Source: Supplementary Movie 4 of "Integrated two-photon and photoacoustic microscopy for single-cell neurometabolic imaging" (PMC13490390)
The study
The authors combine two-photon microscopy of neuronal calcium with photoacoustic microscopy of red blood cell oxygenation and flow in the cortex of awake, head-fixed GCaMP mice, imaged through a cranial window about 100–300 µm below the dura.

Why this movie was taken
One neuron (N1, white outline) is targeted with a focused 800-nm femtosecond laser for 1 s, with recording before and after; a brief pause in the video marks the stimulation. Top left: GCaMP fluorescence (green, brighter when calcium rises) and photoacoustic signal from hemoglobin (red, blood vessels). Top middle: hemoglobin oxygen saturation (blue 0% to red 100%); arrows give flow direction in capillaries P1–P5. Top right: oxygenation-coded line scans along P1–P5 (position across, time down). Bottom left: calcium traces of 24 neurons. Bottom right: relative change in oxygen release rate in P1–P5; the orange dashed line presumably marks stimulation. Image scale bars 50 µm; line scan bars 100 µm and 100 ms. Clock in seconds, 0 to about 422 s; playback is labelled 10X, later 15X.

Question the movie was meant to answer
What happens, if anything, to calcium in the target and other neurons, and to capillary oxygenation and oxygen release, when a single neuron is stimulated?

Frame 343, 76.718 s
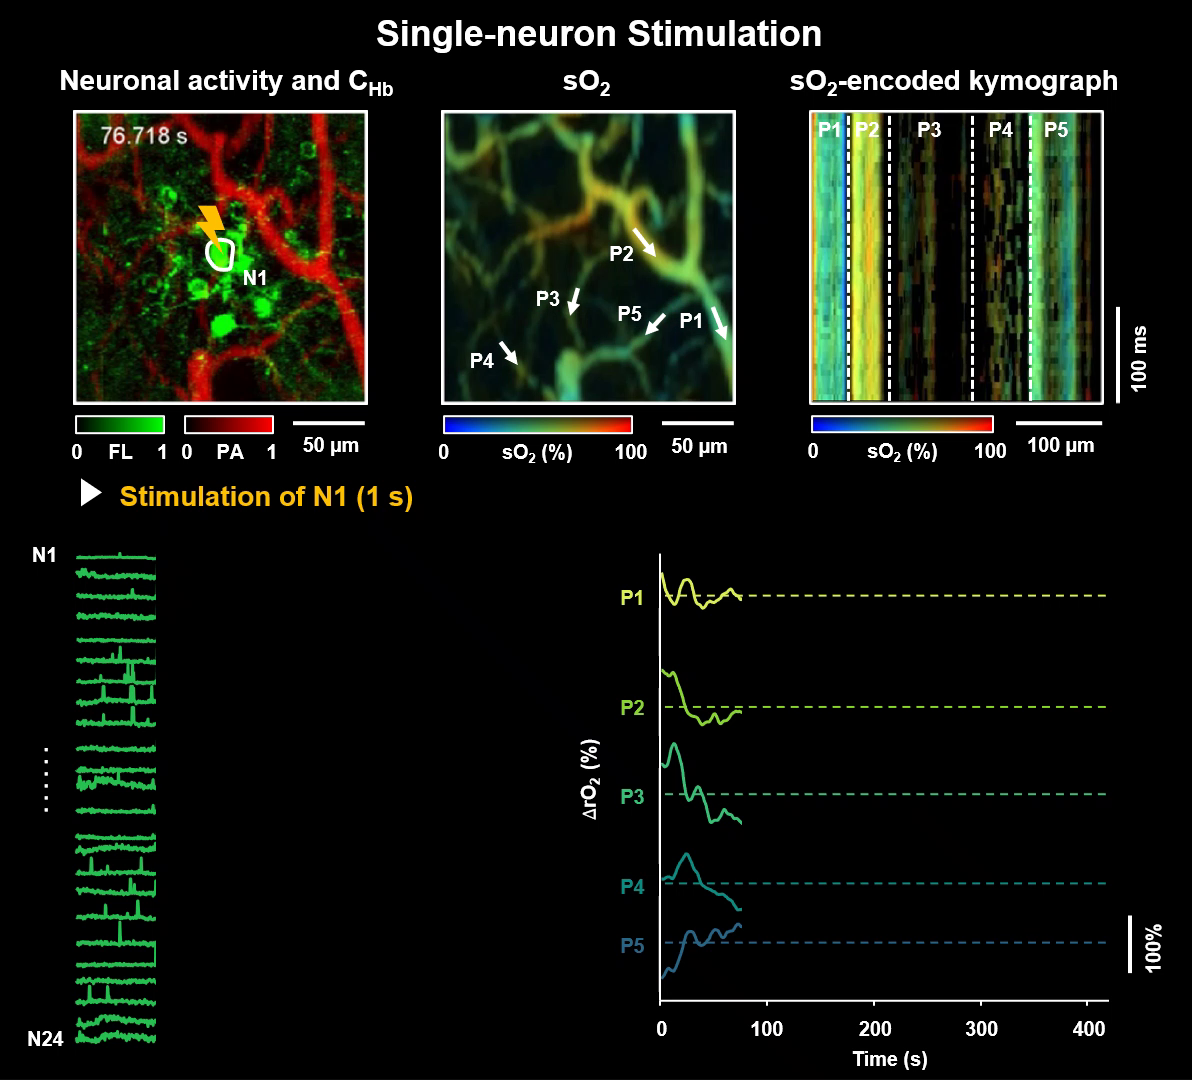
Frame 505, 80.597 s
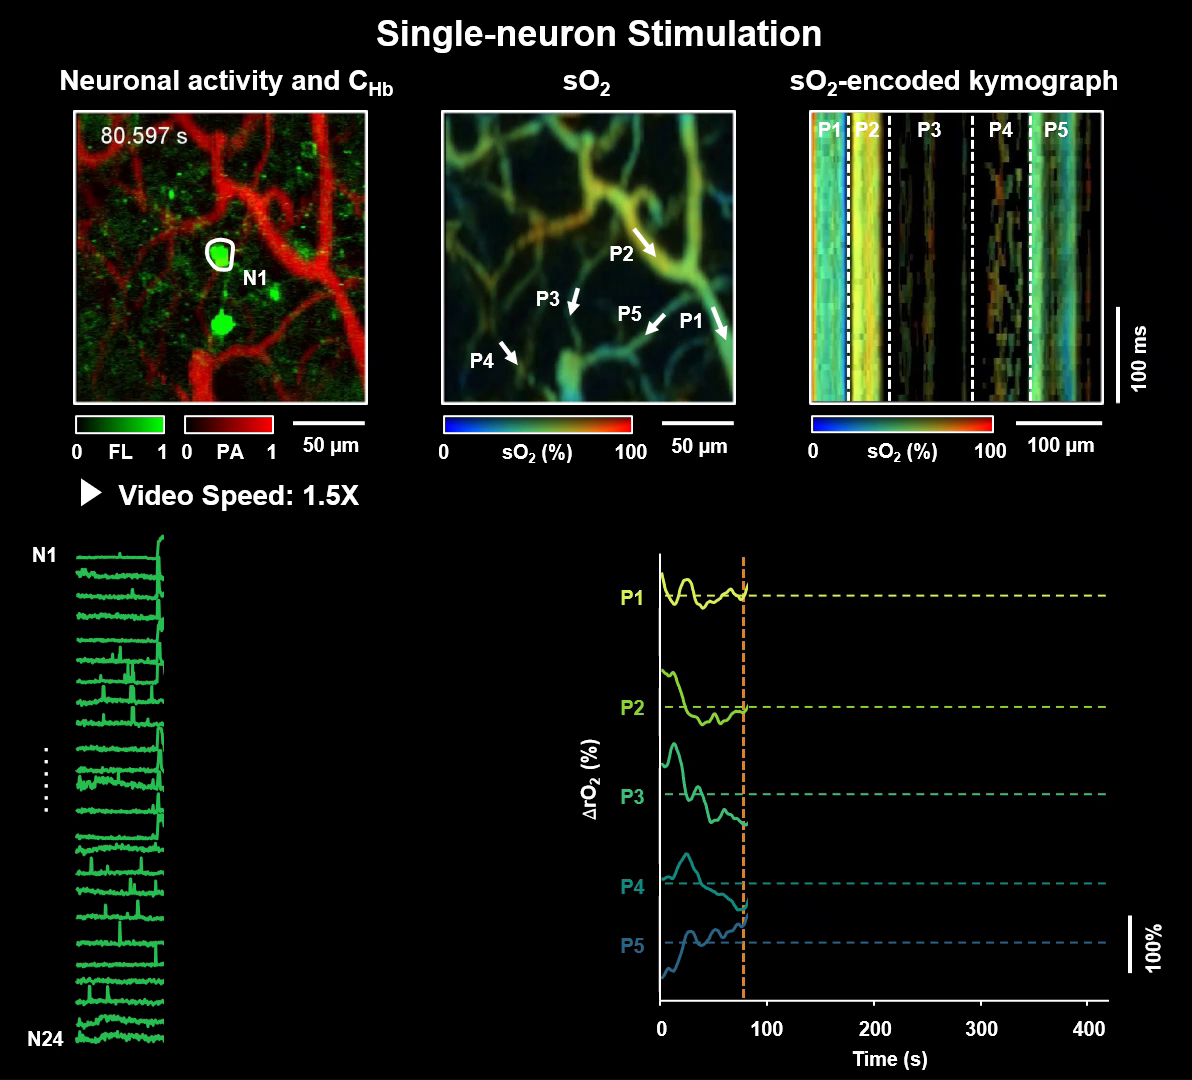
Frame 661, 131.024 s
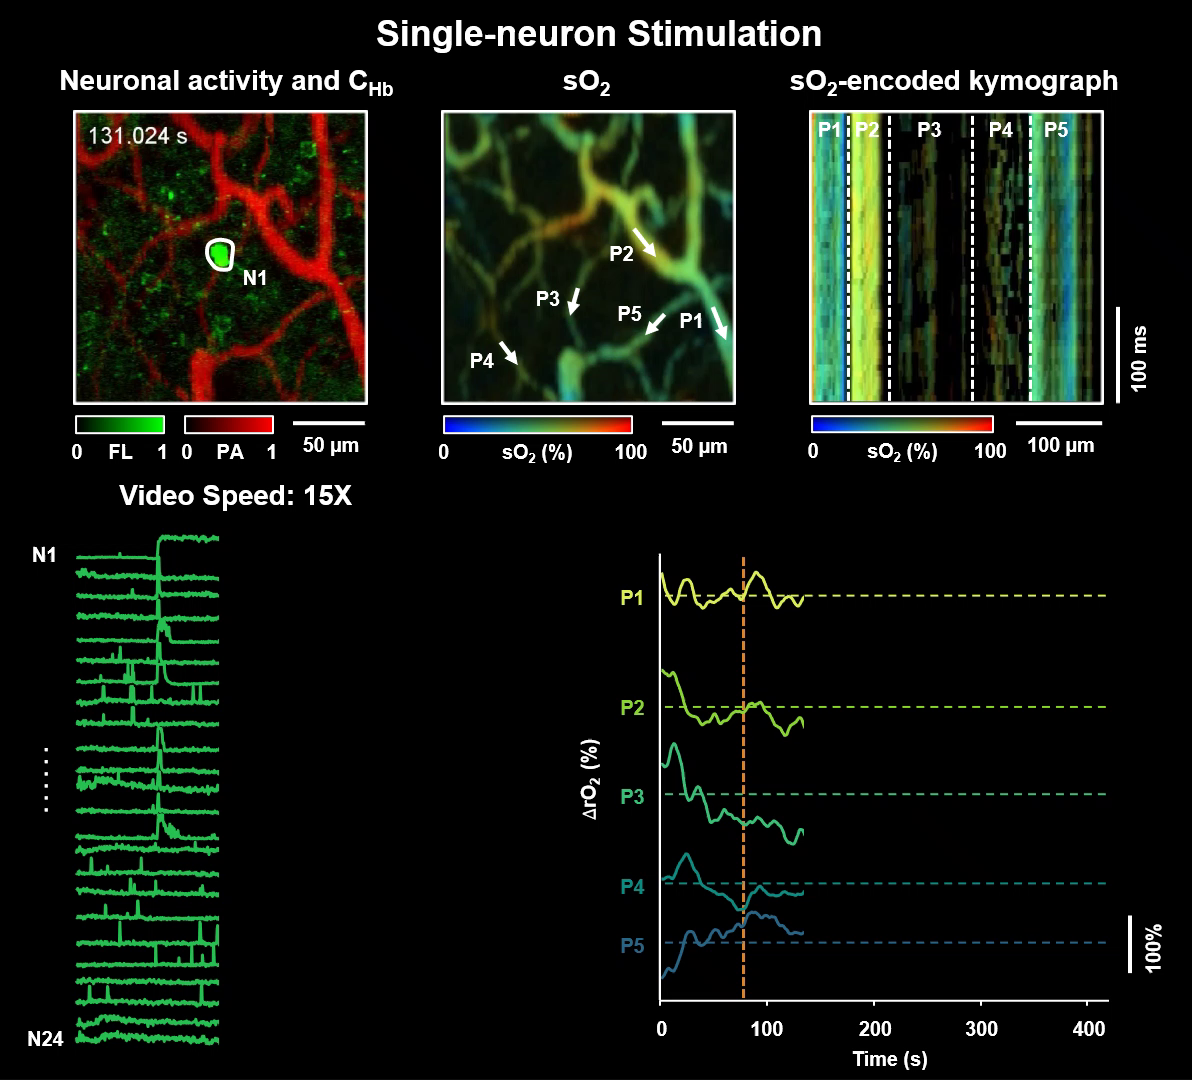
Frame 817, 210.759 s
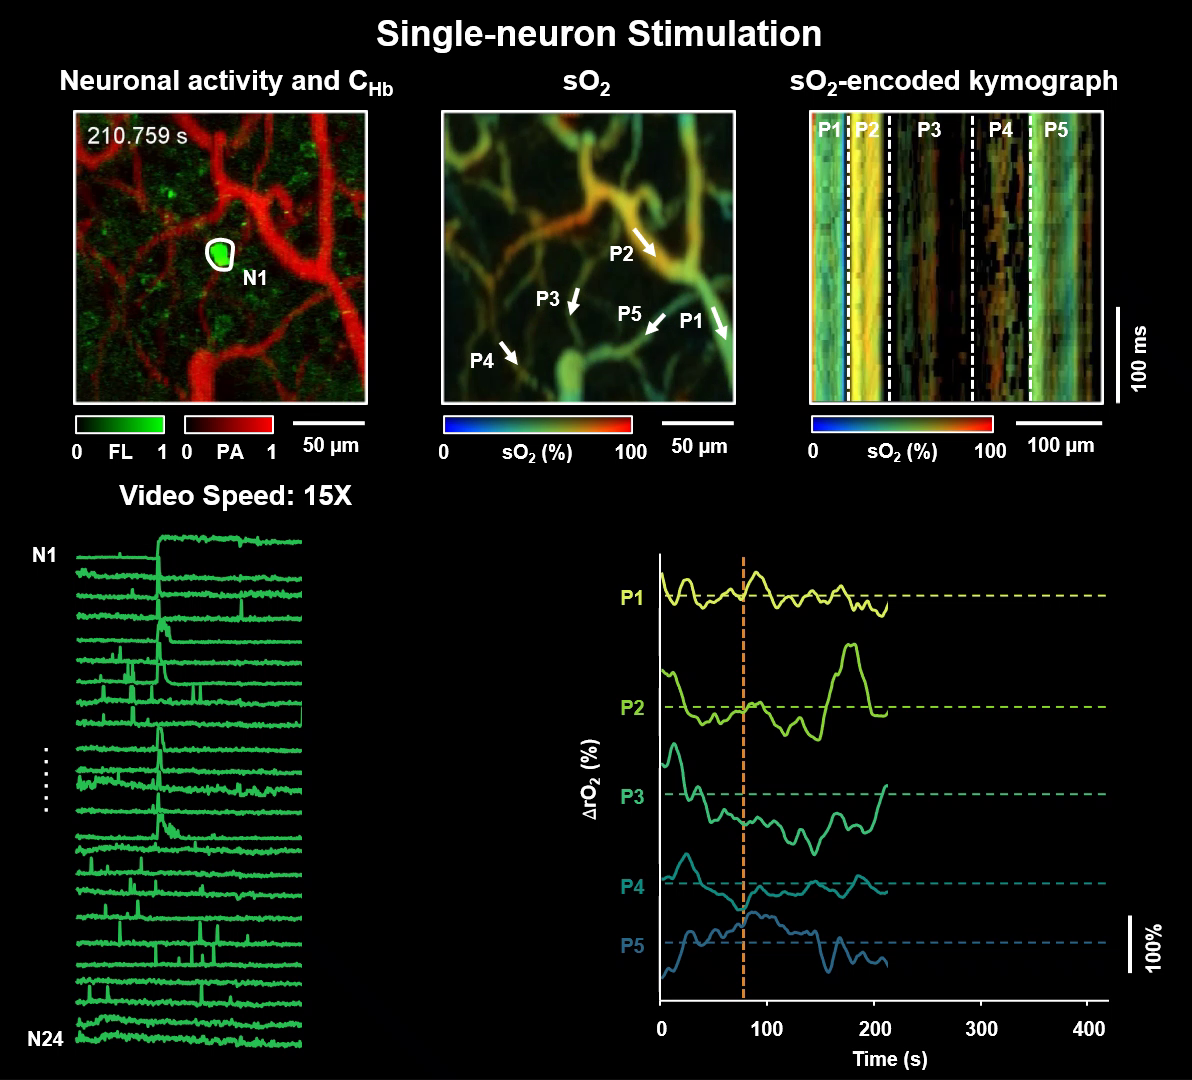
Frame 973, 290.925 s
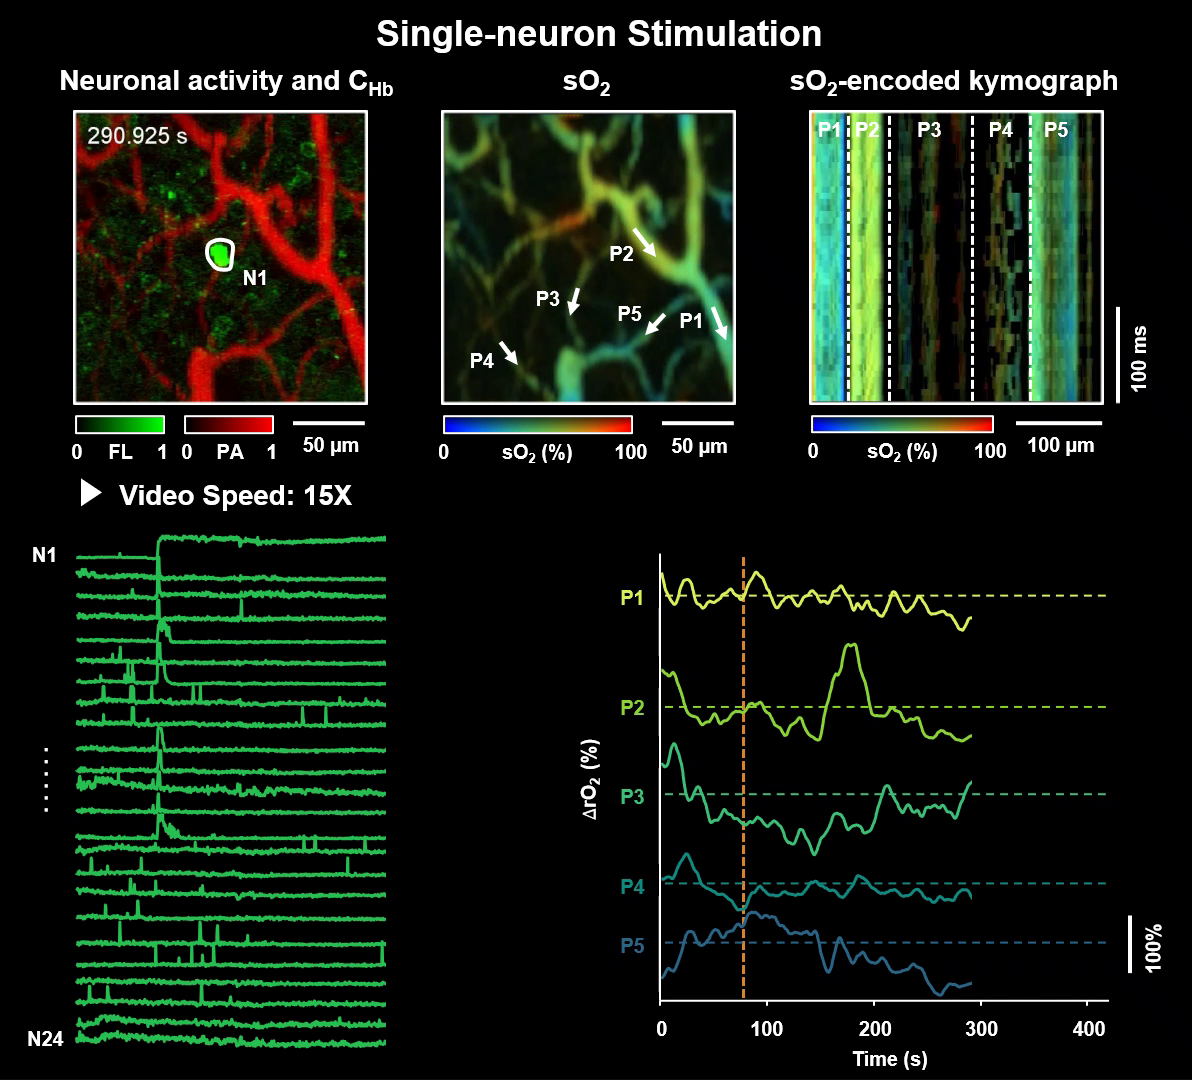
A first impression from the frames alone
N1 never restores its calcium signal after a 1 s light pulse. Seen: N1 changes from a dim, nearly silent soma to a filled bright one by 76.718 s. Its trace then stays near plateau for about 345 s, with little decay, no clear transients and only a small step near 152 s. Recruited neighbours return to rest within about 20 s. Known: GCaMP decays within seconds once calcium is cleared, and nuclear filling is commonly linked to damaged or overloaded neurons. Inference: calcium handling or the membrane has failed, or the light has altered the fluorescence. If N1 is injured, the movie tests a lesion-like event as much as physiological stimulation.

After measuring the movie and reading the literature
Laser-hit neuron stays bright until recording ends
One neuron hit for one second by a focused high-power infrared laser stays filled with bright calcium-sensor signal for the remaining 345 seconds of the movie; injury is the likeliest cause, as the authors themselves concede, but it was not tested.

No test of injury exists in this movie, so the cause below is inference. What is seen is clear: the one neuron targeted (1 of 1) does not return to rest. N1 is nearly invisible before the pulse (mean green 37-66 of 255), jumps to 225 at 76.7 s and is still 192 at 421.9 s, its soma filled throughout. The plotted trace agrees, at roughly 0.96 of maximum just afterwards and 0.84 at 400-416 s. The same recording does show recovery elsewhere: 11 of 11 other traces that jump at the pulse fall back, the slowest at about 96 s. A neighbour that hits the same display ceiling becomes a ring again within seconds.

Several measurements went against the first reading or my own. The step near 152 s coincides with a disturbance of the whole vascular image and is probably motion. The filled nucleus is shared with a neighbour that recovers. N1's pixels are clipped, so the image cannot show slow decay, and image and trace fluctuations do not correlate. The trace also wanders between 0.96, 0.80 and 0.90. I withdraw the slow rise as evidence: about 80% of it is complete by 77.4 s.

Injury with lasting calcium overload remains the best explanation (about 75%). About 100 mW was held on the membrane for 1 s, and a second animal's snapshots show its target still bright about 181 s later. A light-made change in fluorescence (about 15%) is not excluded. In Movie 3, 3 of 3 filled somata recover, but one compact blob near the laser focus persists past 700 s. A living cell that would recover later is also possible.

The finding is in the paper. The legend says 'prolonged activation of the neuron itself', the Discussion calls the laser effects irreversible, and the rebuttal concedes possible permanent damage and cites N1's trace. Supplementary Fig. 13d adds only the scan path; the Fig. 4 image could not be opened. Filled silent neurons after trauma (PMC11232372) and saturated unresponsive cells after excess laser power (PMC6274492) are known.

What is left is a caution about one experiment. The text describes N1 as stimulated, its plateau is excluded from spike counts by a 2-s rule, and the later quiet and oxygen changes may follow a single-cell lesion. A death dye, a calcium-independent excitation wavelength and imaging a day later would decide it.

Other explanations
(a) Light-altered fluorescence or a photoproduct rather than calcium (about 15%). FOR: only the directly irradiated cell persists; a compact blob persists near the focus in Movie 3 for more than 700 s. AGAINST: the signal fills the whole soma, far wider than the stated focal volume. My earlier argument from a slow rise is withdrawn: the upper edge of the trace is already about 80% up by 77.4 s and complete by 81 s, and plot smoothing could explain the rest. Not excluded. (b) Living cell with sustained depolarisation or calcium entry that would recover later (about 8%). FOR: intact shape; 3 of 3 filled somata in Movie 3 recover over seconds to minutes. AGAINST: trace still about 0.84 of maximum after more than 320 s. (c) Display artefact, drift or frozen frames (about 2%). AGAINST: stable registration, neighbours recover in the same frames, separate trace agrees.

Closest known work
Nearest: PMC13490390 (the source, opened): same cell, same result, irreversibility and possible permanent damage stated; left as new only the measured duration (345 s, no recovery) and the motion and saturation caveats. PMC6274492 (opened passages): single-neuron UV laser ablation in GCaMP6s cultures; excess power saturates GCaMP in target and nearby cells, which then show no detectable transients; differs in being culture and another laser. PMC11232372 (opened passages): GCaMP-filled, calcium-overloaded neurons in traumatised neonatal slices do not join network activity and relate to cell death; differs in injury and timescale. PMC4316155 (opened passages): femtosecond irradiation above threshold gives irreversible responses and death in HeLa cells. PMC4746645 (opened passages): low-intensity 800-nm femtosecond light gives transient repeatable calcium rises only with gold particles. PMC5501159 and PMC9205398: abstracts only, in vivo two-photon killing of single brain cells.

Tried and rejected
Step near 152 s as a cellular event: rejected as likely motion. Filled nucleus as an injury sign: rejected as non-specific. Slow decay from the image: invalid, saturated. Slow rise as evidence against a photoproduct: withdrawn, mostly a plotting effect of averaging a vertical stroke. Frozen or drifting frames as the cause: rejected, though about 10% of successive kept frames are near-duplicates.

